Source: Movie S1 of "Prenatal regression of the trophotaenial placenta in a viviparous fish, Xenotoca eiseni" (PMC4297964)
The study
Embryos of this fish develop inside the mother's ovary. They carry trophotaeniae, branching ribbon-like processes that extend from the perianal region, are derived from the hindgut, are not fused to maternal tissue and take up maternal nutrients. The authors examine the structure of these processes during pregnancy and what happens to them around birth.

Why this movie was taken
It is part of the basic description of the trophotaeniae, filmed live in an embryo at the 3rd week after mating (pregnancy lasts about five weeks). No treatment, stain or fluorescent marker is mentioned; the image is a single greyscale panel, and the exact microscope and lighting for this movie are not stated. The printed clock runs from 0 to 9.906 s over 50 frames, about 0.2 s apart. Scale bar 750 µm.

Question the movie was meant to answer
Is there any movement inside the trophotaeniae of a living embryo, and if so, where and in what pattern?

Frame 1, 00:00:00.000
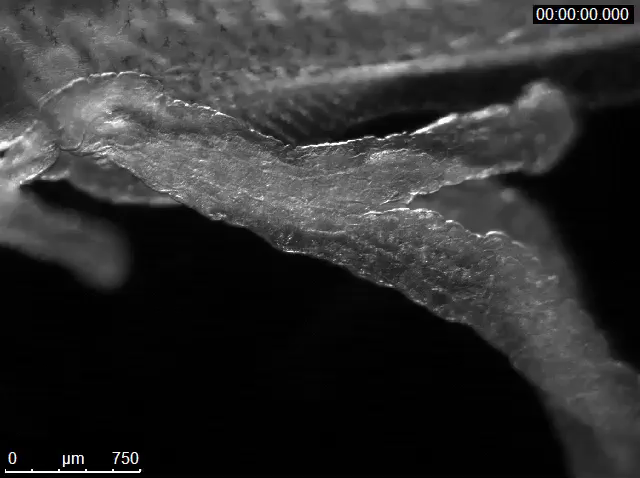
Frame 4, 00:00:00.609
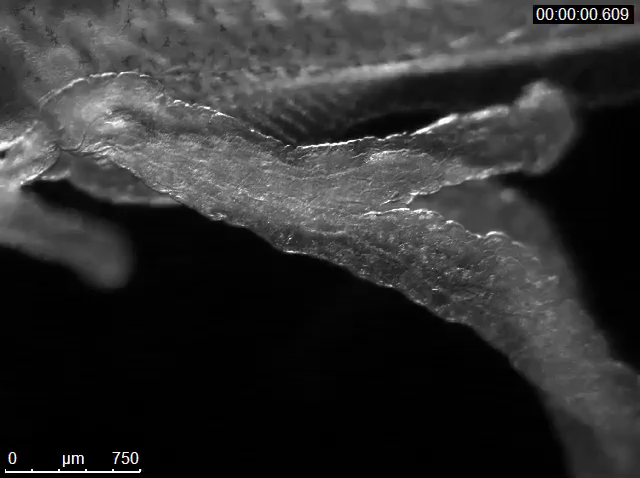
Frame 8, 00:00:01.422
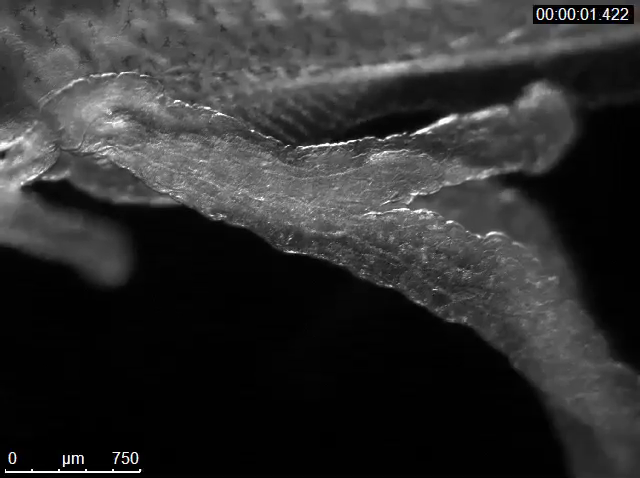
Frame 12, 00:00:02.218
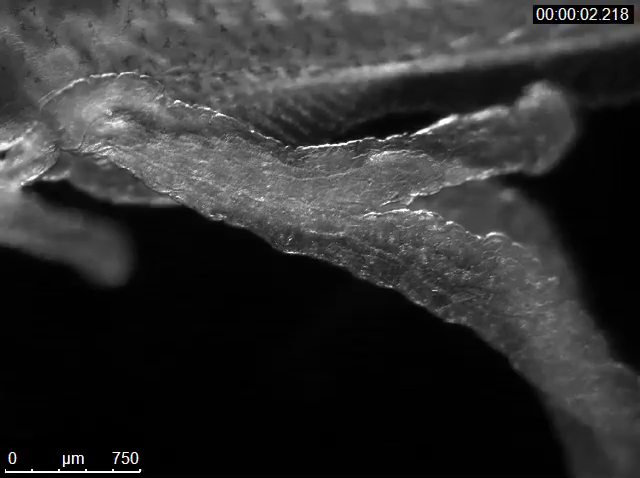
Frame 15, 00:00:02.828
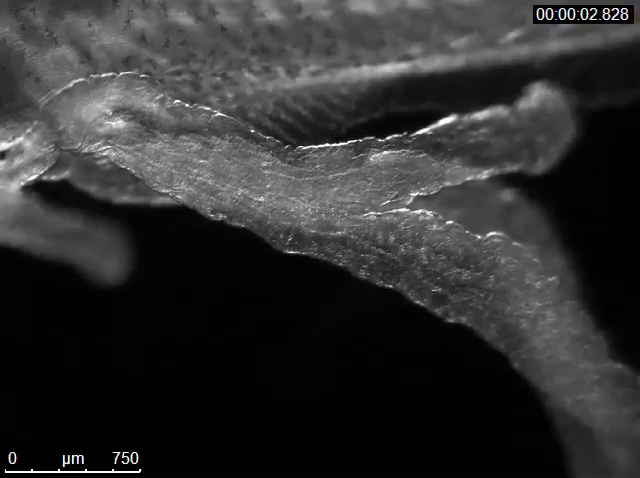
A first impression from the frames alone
Neighbouring lines inside one trophotaenia carry their pattern in opposite directions. Seen: brightness changes are concentrated in narrow lengthwise lines that keep their places. One line from mid-stem into the longer branch steps away from the body (about 0.4 mm/s, frames 5-8, again by frames 33, 36 and 42). Another in the same branch steps toward the body (about 0.1 mm/s, frames 4, 8, 28, 36, 50). The outline moves only a few micrometres, and sway cannot push two nearby lines opposite ways. Known: the ribbon is not fused to the mother, so absorbed material has to return through the embryo's own vessels. Inference: this is a complete supply-and-drain circuit inside each ribbon, with outgoing and returning vessels side by side. Close antiparallel vessels could also exchange solutes or gas with each other, although the movie does not test that.

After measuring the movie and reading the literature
Blood runs both ways inside one feeding ribbon
In one live goodeid fish embryo, vessels about 80-190 micrometres apart in one nutrient-absorbing ribbon carry blood in opposite directions, which is the out-and-back loop that the authors themselves draw, with arrows marked aorta and vein.

What cannot be shown first: no stopped-heart control, tracer or fast movie exists, Movie S1 does not show where outgoing blood turns back, and only one ribbon of one embryo is sharp.

A trophotaenia must return what it absorbs, so blood has to leave the body and come back. Both directions are present in this ribbon. It sways by 10-16 µm, more than the first reader thought. Once that is removed, flicker remains in thin lines that branch and cross like vessels. Three segments from mid-stem into the root of the longer branch shift away from the body at 0.2-0.3 mm/s. The central line of the longer branch shifts toward the body at 0.07-0.15 mm/s, and two other lines also run inward, one of them weak.

Because I placed these segments after seeing the maps, I added blind tests. A direction chosen in one half of the movie held in the other half for all eight kept segments. Of 150 random segments, 34 passed fixed criteria, 16 outward and 18 inward; none of 150 passed when a still picture was moved by the measured sway. Some results went the other way. One line I first called inward peaks near zero shift and is withdrawn. Two others fail the held-out test. Two-frame shifts fail for one outward and one inward segment. The blurred upper branch gives a directional signal I cannot separate from residual motion, and shifts of three pixels are unreliable.

The fry's regressed process in Movie S3 has an outgoing limb at 0.12-0.19 mm/s and a returning one at about 0.2 mm/s, the latter weak and placed after seeing the map. Movie S2 could not be tested.

Blood flow is the best explanation: the vessels contain globin-positive cells and the authors describe circulation. Naming outward lines arteries and inward lines veins, and joining them into a circuit within this ribbon, is inference from Movie S1.

The idea is not new. Fig. 4b of the source draws it: a vessel entering the trophotaenia marked Aorta, turning at the tip and leaving marked Vein. Movie S3 is titled 'Turned edge of the circulation pathway'. What remains is speeds, spacing and several lines per direction in the 3rd-week embryo, which no retrieved paper gives. Countercurrent exchange is untested, and the 80-190 µm spacing does not favour it.

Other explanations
Sway makes lines appear to move (about 1-2%): sway is real, but the sway-only simulation passes 0 of 150 segments and never exceeds r=0.053 on the chosen lines. The simulation leaves out focus change and video compression, and sway-like residue may explain the upper branch.
Frame-rate aliasing reverses a direction (about 5% for at least one key line): 5 frames/s is slow; two-frame shifts support the main outward lines (0.099, 0.041) and the long-branch inward line (0.116-0.121), but not the weaker lines.
Compression or noise (about 1%): shuffled frames remove the peaks.
Surface or ciliary flow (about 2%): the lines are fixed, narrow and branching.
Countercurrent exchange (about 5-7% that it matters): opposite flow is necessary for it, but the lines measured are 80-190 µm apart and nothing measures exchange.

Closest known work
PMC4297964 (source, opened) is the nearest: same ribbon, same circulation, and an aorta-in, vein-out loop drawn in Fig. 4b. What is left as new is only numbers: speeds of about 0.07-0.3 mm/s, spacing of about 80-190 µm, and more than one line in each direction in a single ribbon.
PMC8278012 (opened at passages on vessels): trophotaenia with internal blood vessels, citing Turner 1933 and 1937; studies uptake, no flow direction.
Searches gave no measured flow directions in trophotaeniae. Older goodeid anatomy (Turner; Lombardi and Wourms) was not in the results and may describe the vessel plan.

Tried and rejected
Whole-line correlation resolved clearly only the long-branch inward line; short windows were needed. Per-pair directions were too noisy to confirm most named frames or look for a heartbeat. The y190 inward line was withdrawn because its peak is at -1 px. Lines at x300-345, y230 and in the lower stem failed the held-out test; the bright upper edge, body skin and blurred upper branch were not counted as flow. Movie S2: first run gave no output; the rerun showed no clear lines, and results were symmetrical or motion-dominated. Movie S3: first right-limb lines were null; re-placed after seeing the direction map, two of them gave r=0.081 and 0.072 against shuffled maxima of 0.061 and 0.050, while the upper right line (0.057 against 0.061) did not pass and the lower right line (0.057 against 0.055) disagreed between halves. One S3 tissue control also exceeded shuffled frames.

